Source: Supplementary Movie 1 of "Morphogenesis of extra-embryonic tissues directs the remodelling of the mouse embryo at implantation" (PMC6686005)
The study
The authors film and stain mouse embryos around implantation, and use inhibitors, to ask how the blastocyst changes shape and what its outer extra-embryonic layer, the trophectoderm (TE), does. The part of the TE covering the epiblast is called polar; the part around the cavity is called mural.

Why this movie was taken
It is part of the basic description of TE cell behaviour before implantation. It shows one live, untreated E3.5 blastocyst carrying Cdx2-GFP, a reporter that marks the TE. The orange-brown signal is presumably Cdx2-GFP in nuclei (the colour is not explained). Cyan dots are added by software and mark individually tracked cells; not every nucleus has one. It is a single panel, apparently a 3D rendering of spinning-disc stacks (40x objective, 1 µm z-steps). There are 121 time points, 10 min apart, about 20 h in all. No clock, scale bar or labels are visible in the frames checked, and the polar and mural sides are not marked.

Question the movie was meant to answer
How do individual TE cells behave over time in the pre-implantation blastocyst, and do their positions change?

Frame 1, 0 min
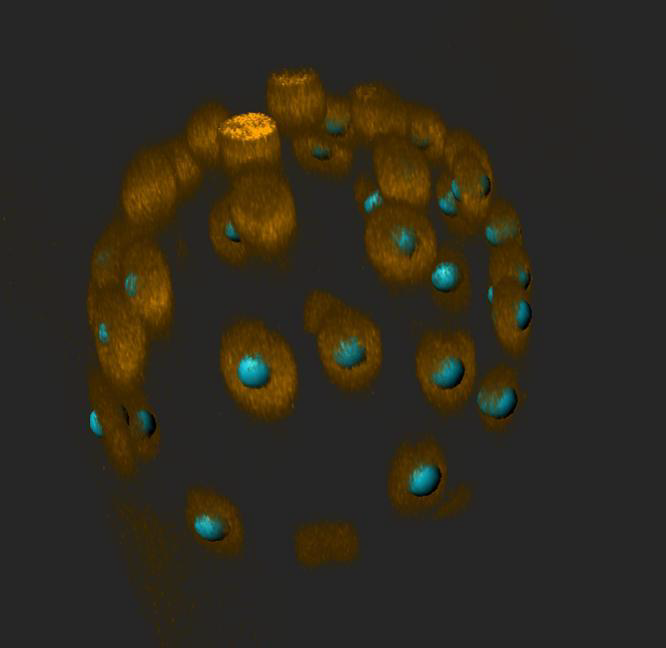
The trophectoderm (TE) of this E3.5 blastocyst is a single-layered epithelium, seen here through its nuclei, which carry the Cdx2-GFP reporter. Cdx2 is the transcription factor that maintains TE identity, so the unlabelled interior should hold the fluid cavity and the inner cell mass, which forms the epiblast and primitive endoderm. In blastocysts generally, TE cells are sealed by tight junctions and pump ions inward; water follows, and the cavity's pressure stretches the wall. The polar TE keeps dividing, supported by FGF from the inner cells, whereas mural cells gradually stop dividing and become giant cells. Tracking will test whether cells hold their places in this sheet, move between polar and mural regions, or are redistributed by division and stretching.

At the start the TE is already a curved shell around a dark interior, consistent with an expanded cavity. Its nuclei are crowded along one cap and the flanks but widely spaced toward the opposite end. The crowded cap may be polar and the sparse end mural, but without an epiblast marker this is a guess, and dimmer signal there could reflect imaging depth as well as lower Cdx2. Flat-topped nuclei are cut by the stack edge, so their columnar outlines do not report cell shape.

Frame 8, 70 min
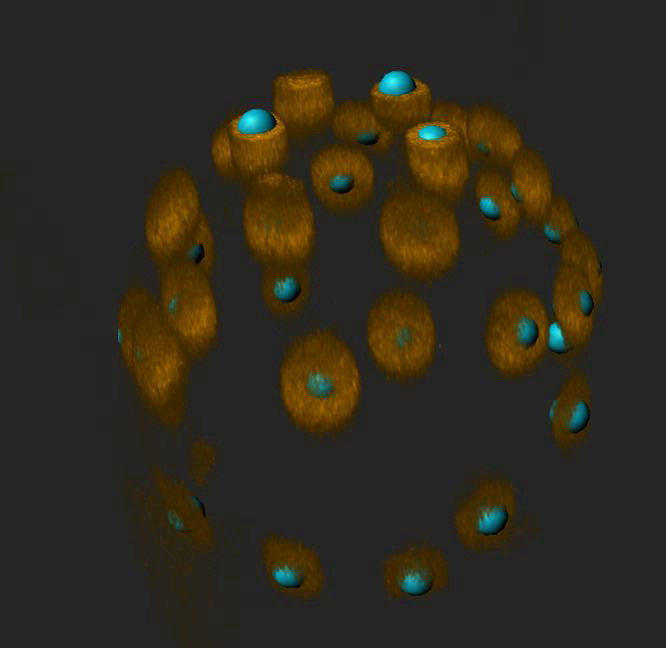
The blastocyst keeps expanding, probably as the TE pumps ions and water follows into the cavity. The nuclear shell widens by roughly 8%, mostly in small steps over the first 50 min, and gaps between nuclei open on the cavity-facing flanks. Because tight junctions hold the cells together, each TE cell probably spreads to cover more surface. Membranes are unlabelled, so cell flattening is not directly visible, and embryo tilt could add to the apparent widening.

Individual cells mostly keep their neighbours. The three large nuclei across the near face stay in the same order, and I see no convincing division there. The abrupt shift between 60 and 70 min is best read as the whole embryo rolling: near nuclei move together, while far-side nuclei shift relative to them. It also brings a previously clipped nucleus at the sparse end fully into view. So this displacement is not evidence that cells are migrating between polar and mural TE.

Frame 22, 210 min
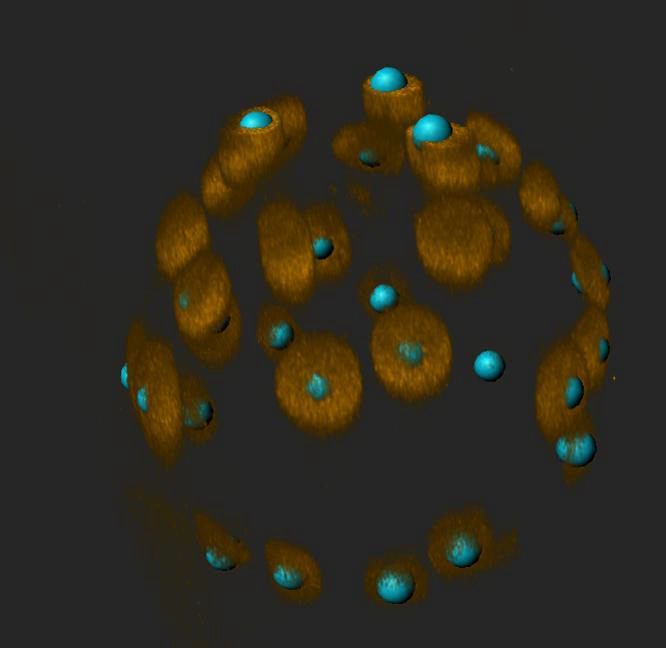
The blastocyst keeps filling, then seems to lose fluid. The nuclear shell widens by a further 7% to 160 min, then between 160 and 180 min narrows by about 7% and shortens by about 5%, returning to its width at 70 min, where it stays to 210 min. Slow gain followed by fast loss on both axes suggests pumping until the wall or a junction leaks and the stretched TE recoils. No mitosis is visible, so this leak needs no dividing cell to explain it.

The embryo also tilts during the loss. Far-side nuclei, nearly still until then, shift toward the sparse end together by 6-8% of the shell's length, while near-face nuclei hardly move. One far nucleus passes behind a large near nucleus, so the apparent doublet there is overlap rather than division. Some tracked far nuclei look nearly empty of Cdx2-GFP, but depth could explain this.

One near-face cell separates from its neighbour by about 30%, moving toward the flank and sparse end mainly between 90 and 160 min, before the loss. Local stretching of the sheet, nuclear repositioning within the cell, or rolling could all explain this; without membranes, neighbour exchange cannot be shown.

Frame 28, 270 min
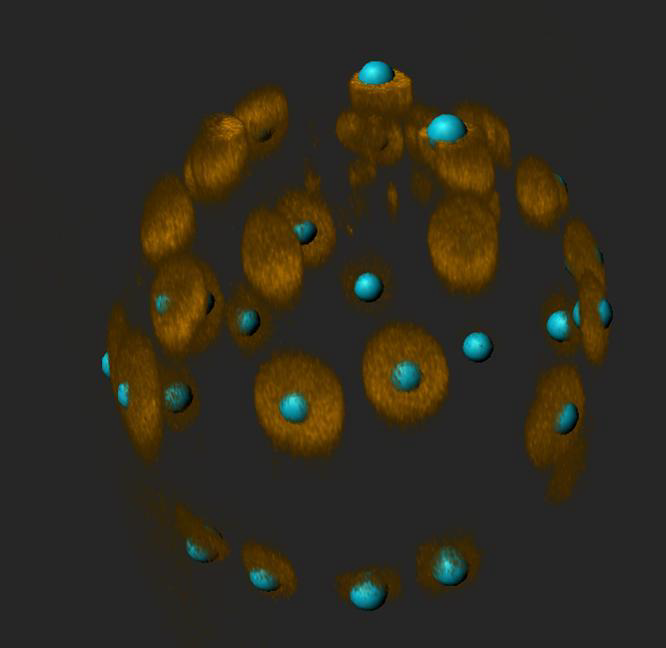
The blastocyst refills slowly after its fluid loss. The nuclear shell widens by about 4% in small, steady steps, recovering roughly two-thirds of the lost width, as expected if the TE's pumping again outpaces leakage. On the near face, nuclei move apart by roughly 10-15% while keeping their neighbours. Two near the crowded cap shift toward opposite flanks, which rolling alone does not readily explain. Local stretching of the TE fits best, although perspective may exaggerate it.

The embryo also keeps turning, but the direction has reversed. Near-face nuclei now drift toward the sparse end while far-side ones move toward the cap, again giving no evidence of independent migration.

Beneath the cap, one deep nucleus becomes lobed from about 240 min and small Cdx2-GFP-positive bodies become more distinct beside it. A dying cell's nuclear fragments, weak residual Cdx2 in inner cells, or overlapping deep nuclei could produce this; I see no clear division into two daughters.

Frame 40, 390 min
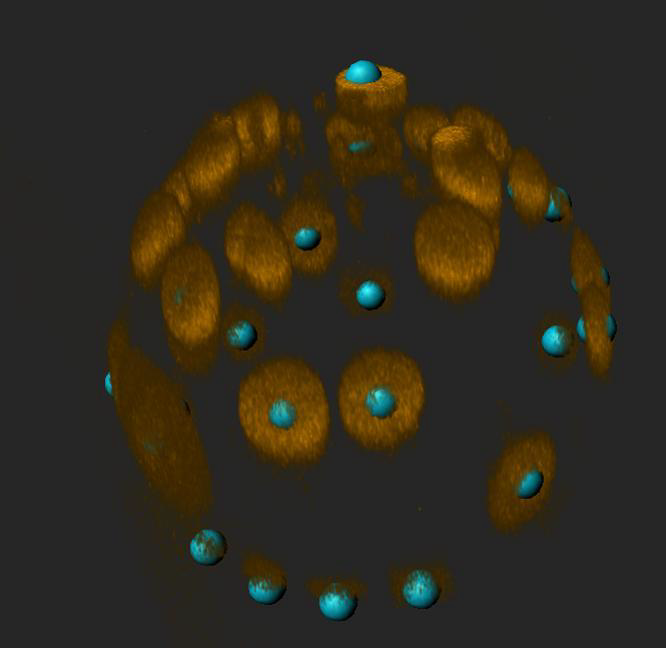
The blastocyst deflates and refills. After filling slowly to 320 min, the nuclear shell loses about 6% of both width and length within 10 min, then nearly regains its width by 390 min. Brief fluid loss through a TE junction, then renewed pumping, would explain this asymmetry; mouse blastocysts in culture can collapse this way (PMC12043133).

The sheet also shifts toward the sparse end. At 390 min the shell is as wide as at 270 min, yet the near-face cell by the flank has moved about 12% of the shell's length that way, one central nucleus about 5%, and three far-side nuclei 1-3% in the same direction. Rolling would move the two faces oppositely, so this is the first sign of tissue displacement away from the cap, though small on the far side.

The most distinct cellular event is on the flank. One TE cell's Cdx2-GFP looks compact until 350 min, then by 370 min is dim and spread over an area much larger than a nucleus, and stays so at 390 min. Nuclear envelope breakdown at mitotic entry would release the reporter this quickly; rupture or damage is possible, and no daughters are visible yet. The spread follows the deflation, so it is not an evident cause.

The two central nuclei end about 10% closer, so their earlier separation was not lasting stretch. Neighbours keep their order.

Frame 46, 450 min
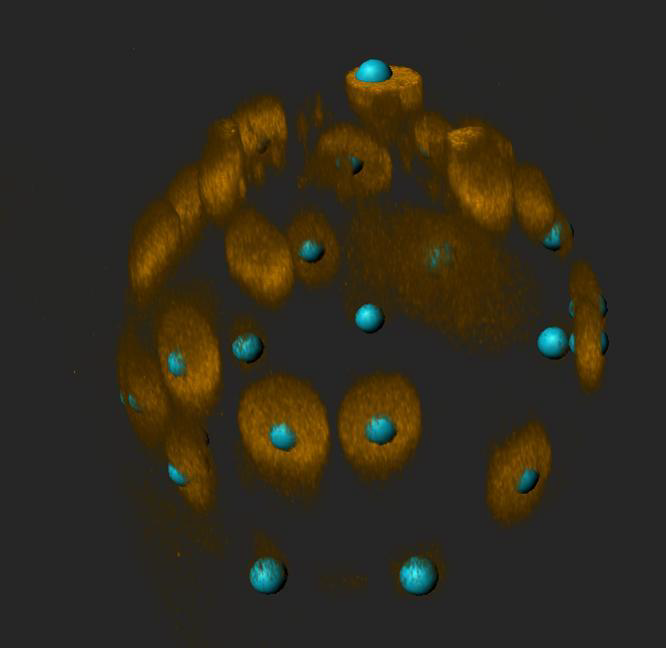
A TE cell on the flank completes division. Its Cdx2-GFP stays spread through the cell until 420 min, then gathers into two separate nuclei by 430 min, so mitosis now replaces nuclear rupture as the explanation. The diffuse phase lasted roughly an hour. The daughter nuclei lie along the parent cell's long axis, both at the surface, so this division probably adds a cell to the TE sheet rather than sending one inward. Retained reporter suggests both inherit TE identity.

A second cell, on the near side below the crowded cap, probably enters mitosis: its nucleus is compact at 440 min and its reporter fills a several-fold larger area at 450 min. That spread also gives a glimpse of a broad TE cell normally hidden by nuclear labelling.

The nuclear shell narrows by about 5% and shortens by about 4% between 430 and 440 min, probably another fluid leak, now just as the flank daughters have formed. Mitosis can weaken tight junctions in blastocysts, but the earlier losses came with no visible division, so the timing may be coincidence. The two central nuclei keep their spacing.

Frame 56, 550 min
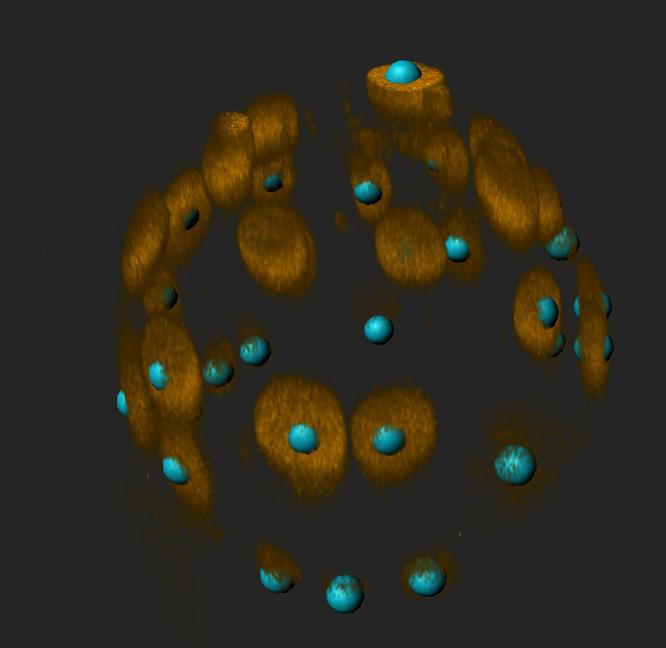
The TE is proliferating in several places. The near-side cell suspected of entering mitosis completes division: its Cdx2-GFP stays spread through the cell to 490 min, then appears in two narrow nuclei by 500 min. These broaden and move apart by about a third by 550 min, as expected if nuclei regrow and import the reporter while the daughters respread.

A cell beneath the crowded cap follows. It loses its compact nucleus by 470 min, and by 510-520 min two small, newly tracked nuclei flank its former position. They are probably its daughters, but whether both remain in the TE is unclear. The small Cdx2-GFP-positive bodies nearby persist, so they are not simply part of this mitosis.

By 550 min, a flank cell nearer the sparse end has also released its reporter, probably entering mitosis. If that end is mural, its cells have not all stopped dividing.

The shell widens slightly while both cells are in mitosis, then narrows by about 2% and shortens by about 3% between 520 and 530 min, just after the divisions end. This may be a minor fluid leak, but it is small enough for tilt. Interphase neighbours keep their order; division is the clearest local rearrangement.

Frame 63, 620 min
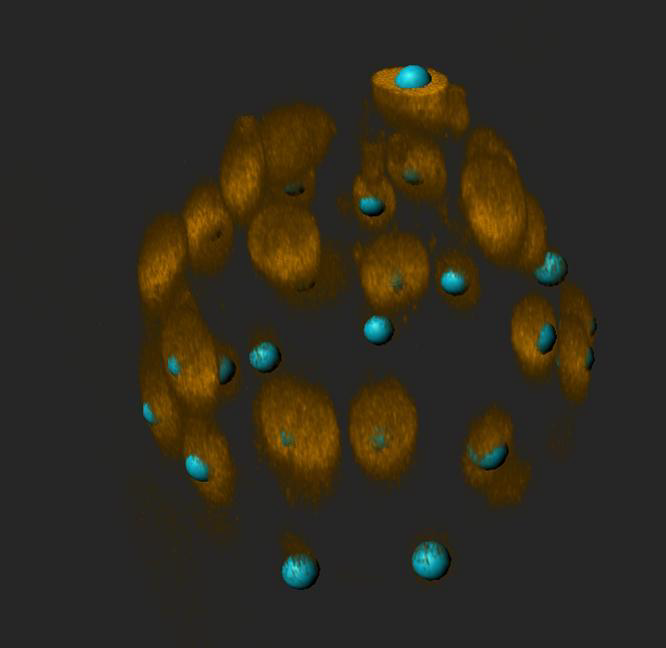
The blastocyst probably loses cavity fluid abruptly while several TE cells are dividing. The nuclear shell holds its width to 600 min, then narrows by about 7% by 610 min and a little more by 620 min, with some shortening. The two central nuclei draw roughly 9% closer and become narrower, as expected if a stretched sheet recoils. Tilt may contribute, but narrowing and shortening together favour deflation, the largest so far.

The flank cell nearer the sparse end leaves mitosis: its Cdx2-GFP is diffuse until 580 min and concentrated in a nucleus by 600 min. A dimmer neighbouring body is probably its sister. Meanwhile, a cell at the crowded cap loses its compact nucleus between 580 and 600 min and is still diffuse at 620 min. A deeper cell nearby probably does the same.

These mitotic entries precede the deflation, so loosened junctions are a plausible cause, but earlier divisions without deflation make that only a guess. Interphase cells largely keep their order.

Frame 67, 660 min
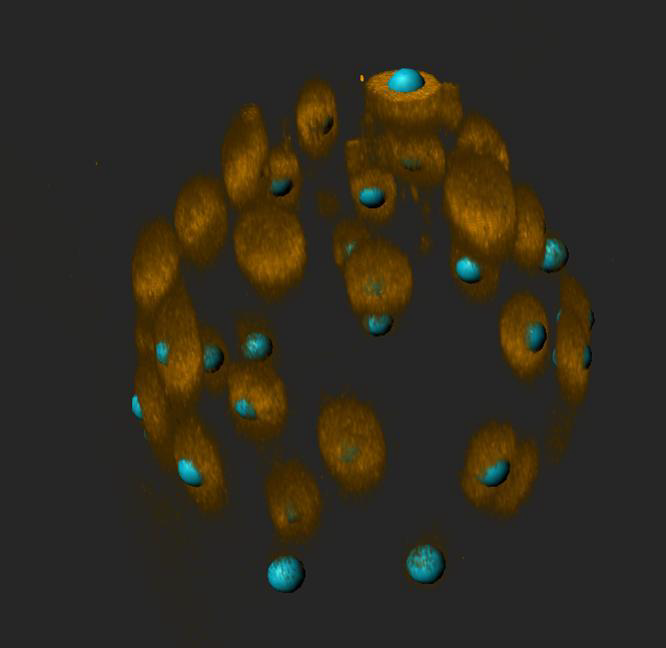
The TE is adding cells on its near face. One of the two central cells followed from the start enters mitosis between 620 and 630 min: its Cdx2-GFP spreads from a compact nucleus through the whole cell, remains diffuse to 650 min, and by 660 min is confined to two smaller nuclei. The cell stays about twice as long as wide rather than rounding fully, and its daughters separate along that axis, one toward the cap and one toward the sparse end. This suggests division in a flattened, stretched cell; in other epithelia such divisions relieve tension, but tension is not measured here.

The deeper cell beneath the cap also divides, giving two newly tracked daughters by 630 min. The diffuse cap cell regains a nucleus by 640 min, although its sister is unclear.

The shell recovers only about 1% of its width, so refilling has barely begun. The central cell entered mitosis after the deflation, so it cannot have triggered it. Its undivided neighbour shifts slightly toward the daughters, beyond the general drift, a small rearrangement linked to division rather than migration.

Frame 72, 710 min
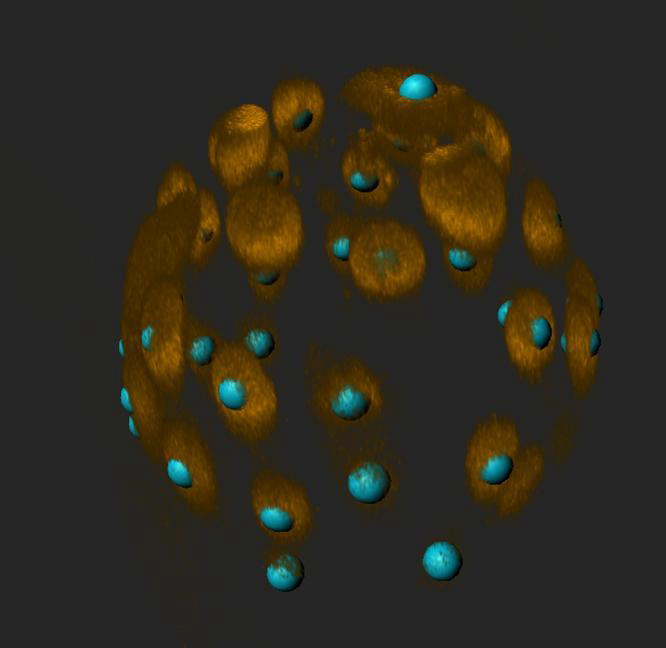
The TE goes through a burst of divisions while its cavity probably refills. The second of the two central near-face cells enters mitosis between 660 and 670 min: its Cdx2-GFP spreads faintly through a broad, angular, incompletely rounded cell until 700 min, then gathers into two nuclei by 710 min. They align between cap and sparse end, as its neighbour's daughters did, and both appear to lie at the surface, so the sheet probably gains a cell. Those earlier daughters are now about 9% farther apart, consistent with respreading or tissue expansion.

Two adjacent flank cells enter mitosis about 10 min apart. The one nearer the cap has two narrow nuclei by 700 min; its neighbour is still diffuse. A clipped cap cell also releases its reporter by 700 min. Related cell-cycle timing could explain this clustering, but lineage is unknown.

The nuclear shell meanwhile widens by about 4%, gradually. Several concurrent mitoses therefore do not prevent apparent refilling, weakening the idea that mitosis alone caused the earlier deflation.

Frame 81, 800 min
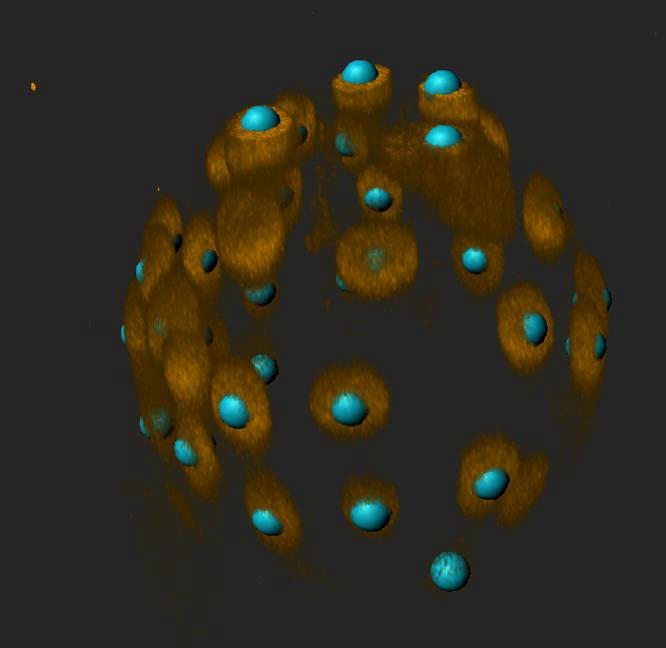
The TE continues its burst of divisions through another probable fluid loss. The clipped cap cell completes mitosis: its Cdx2-GFP is diffuse to 730 min, and by 740 min two nuclei lie side by side at the cap surface, so both daughters probably stay in the epithelium. The last diffuse flank cell also regains compact signal by 740 min, though crowding hides which nuclei are sisters.

Two more cap-region cells follow. A deeper one releases its reporter between 740 and 760 min, and a newly visible tracked nucleus by 800 min is probably one daughter. The large clipped nucleus beside it stays compact to 780 min but is diffuse from 790 min, indicating mitotic entry. Recent divisions thus favour the cap, as expected if it is polar, but do not prove it.

On the near face, the second central cell's daughter nuclei enlarge and separate by about 30%, consistent with respreading. The first pair ends about 12% closer, so their earlier separation was not lasting.

The shell narrows by about 6% between 720 and 730 min, with slight shortening, then regains its width over the next hour. Fast loss and slow recovery again suggest a leak and refilling. The cap cell is still in mitosis then, so weakened junctions are possible, but tilt probably contributes too.

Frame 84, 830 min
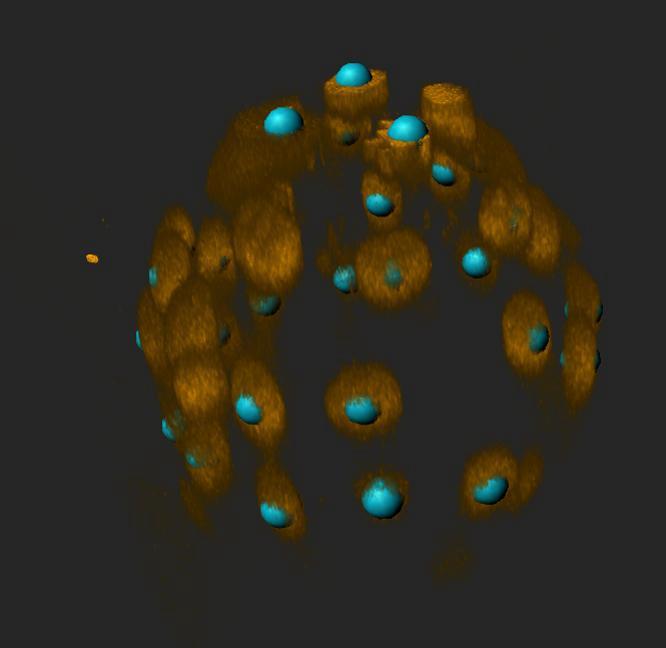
The cap TE keeps dividing, and the blastocyst then seems to lose a little cavity fluid. The cap cell that entered mitosis by 800 min completes it: its Cdx2-GFP is still diffuse at 810 min, but by 820 min two compact nuclei lie well apart, one at the cap and the other toward the flank. Both look superficial, so the division probably adds a cell to the TE. On the opposite shoulder of the cap, another large nucleus loses its compact outline by 810 min, and its reporter is still spread through a broad cell at 830 min, as expected during mitosis. A dim far-side cell may follow, but depth makes that uncertain.

The nuclear shell holds its width to 820 min, then narrows by about 5% and shortens by about 4% within 10 min. Two neighbouring near-face nuclei draw roughly 9% closer, and flank nuclei crowd, consistent with a stretched sheet recoiling, although tilt may contribute. The shoulder cell was already in mitosis, so junction weakening is possible, but timing alone cannot establish it.

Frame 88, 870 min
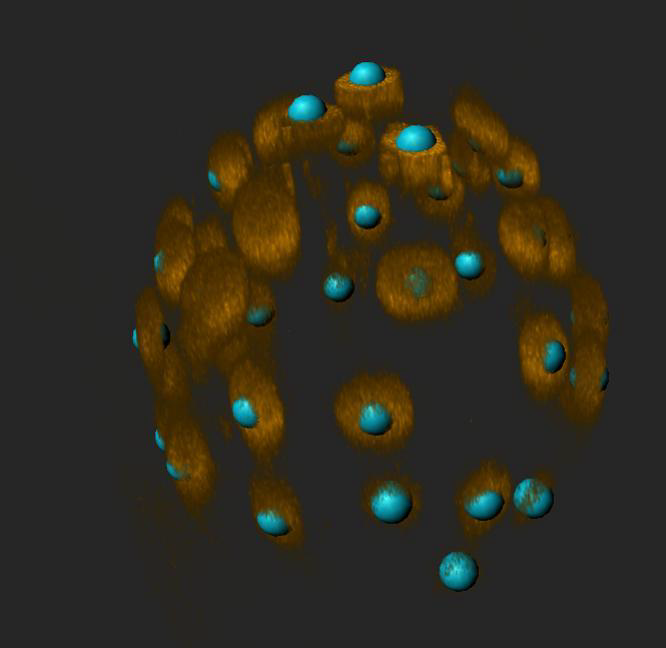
The TE adds cells on both sides of the crowded cap. The shoulder cell already in mitosis keeps its Cdx2-GFP spread out until 840 min, and by 850 min compact nuclei lie there, one nearer the cap and one toward the flank. They are probably sisters in the surface layer, although a clipped neighbour complicates pairing. On the opposite side, a broad, dim cell is still diffuse at 850 min. By 860 min one nucleus has formed at the flank, with a dimmer, deeper body nearby that may be its sister, so the suspected second mitosis is now supported.

A third flank cell looks larger and more diffuse by 870 min, but overlapping nuclei could mimic mitotic entry.

The nuclear shell widens by only about 2%, so refilling remains unproven. Near-face nuclei drift together toward one flank while far-side nuclei move slightly the other way, indicating rolling rather than migration. The newly tracked cells at the sparse end were already dimly visible, so they are not new arrivals.

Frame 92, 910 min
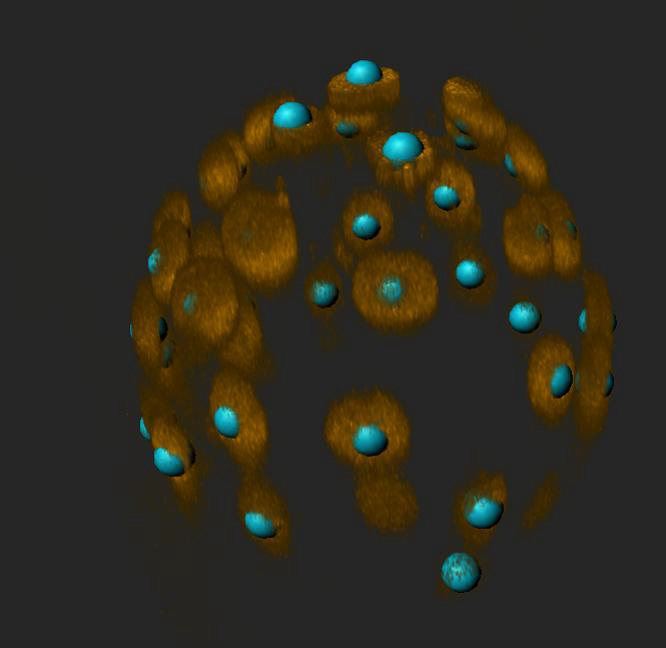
The TE probably completes one more division on the flank while the blastocyst slowly refills or holds its volume. The flank cell suspected of entering mitosis keeps its Cdx2-GFP broad and poorly bounded to 880 min; from 890 min the reporter is increasingly confined to a compact, oval nucleus. One track begins in it at 890 min and another just beyond it at 900 min, as expected for daughters. This supports mitosis over simple overlap, but crowding leaves the sister nucleus, and whether it stays at the surface, unclear.

The nuclear shell widens by about 2% and the two large near-face nuclei separate by about 3%, too little to distinguish filling from tilt. Near-face nuclei still drift toward that flank, while a deep nucleus below the cap emerges from behind a clipped one, so rolling continues and neighbour order is kept.

At the sparse end two tracks stop at 910 min, but dim Cdx2-GFP remains at both sites. These cells have not disappeared; one signal is broad, yet the marker previously hid it, so mitotic entry cannot be inferred.

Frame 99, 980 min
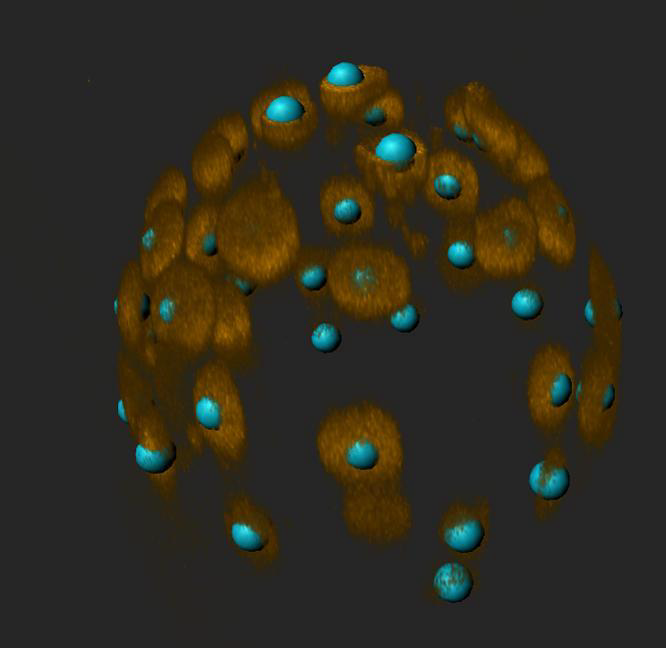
The blastocyst now refills convincingly, probably because the TE's ion pumping draws in more water than leaks out. The nuclear shell widens by about 5% in small, steady steps, and with the earlier gains this more than offsets the narrowing at 830 min. Across the near face, the central nucleus and its neighbour toward the sparse end move about 14% apart, and two overlapping flank nuclei come apart. This fits stretching of a sealed sheet, although rolling and perspective exaggerate it.

The division burst pauses: I see no convincing release of Cdx2-GFP or new daughter pair. The broad body near the sparse end keeps its shape throughout, longer than the earlier mitoses lasted, so it is more likely an interphase nucleus than a dividing cell.

Cap nuclei also shift against a deeper one between 970 and 980 min, indicating a further tilt rather than migration. Two new tracks over the dark interior have almost no visible reporter, so they do not demonstrate births; faint far-side TE cells are likelier.

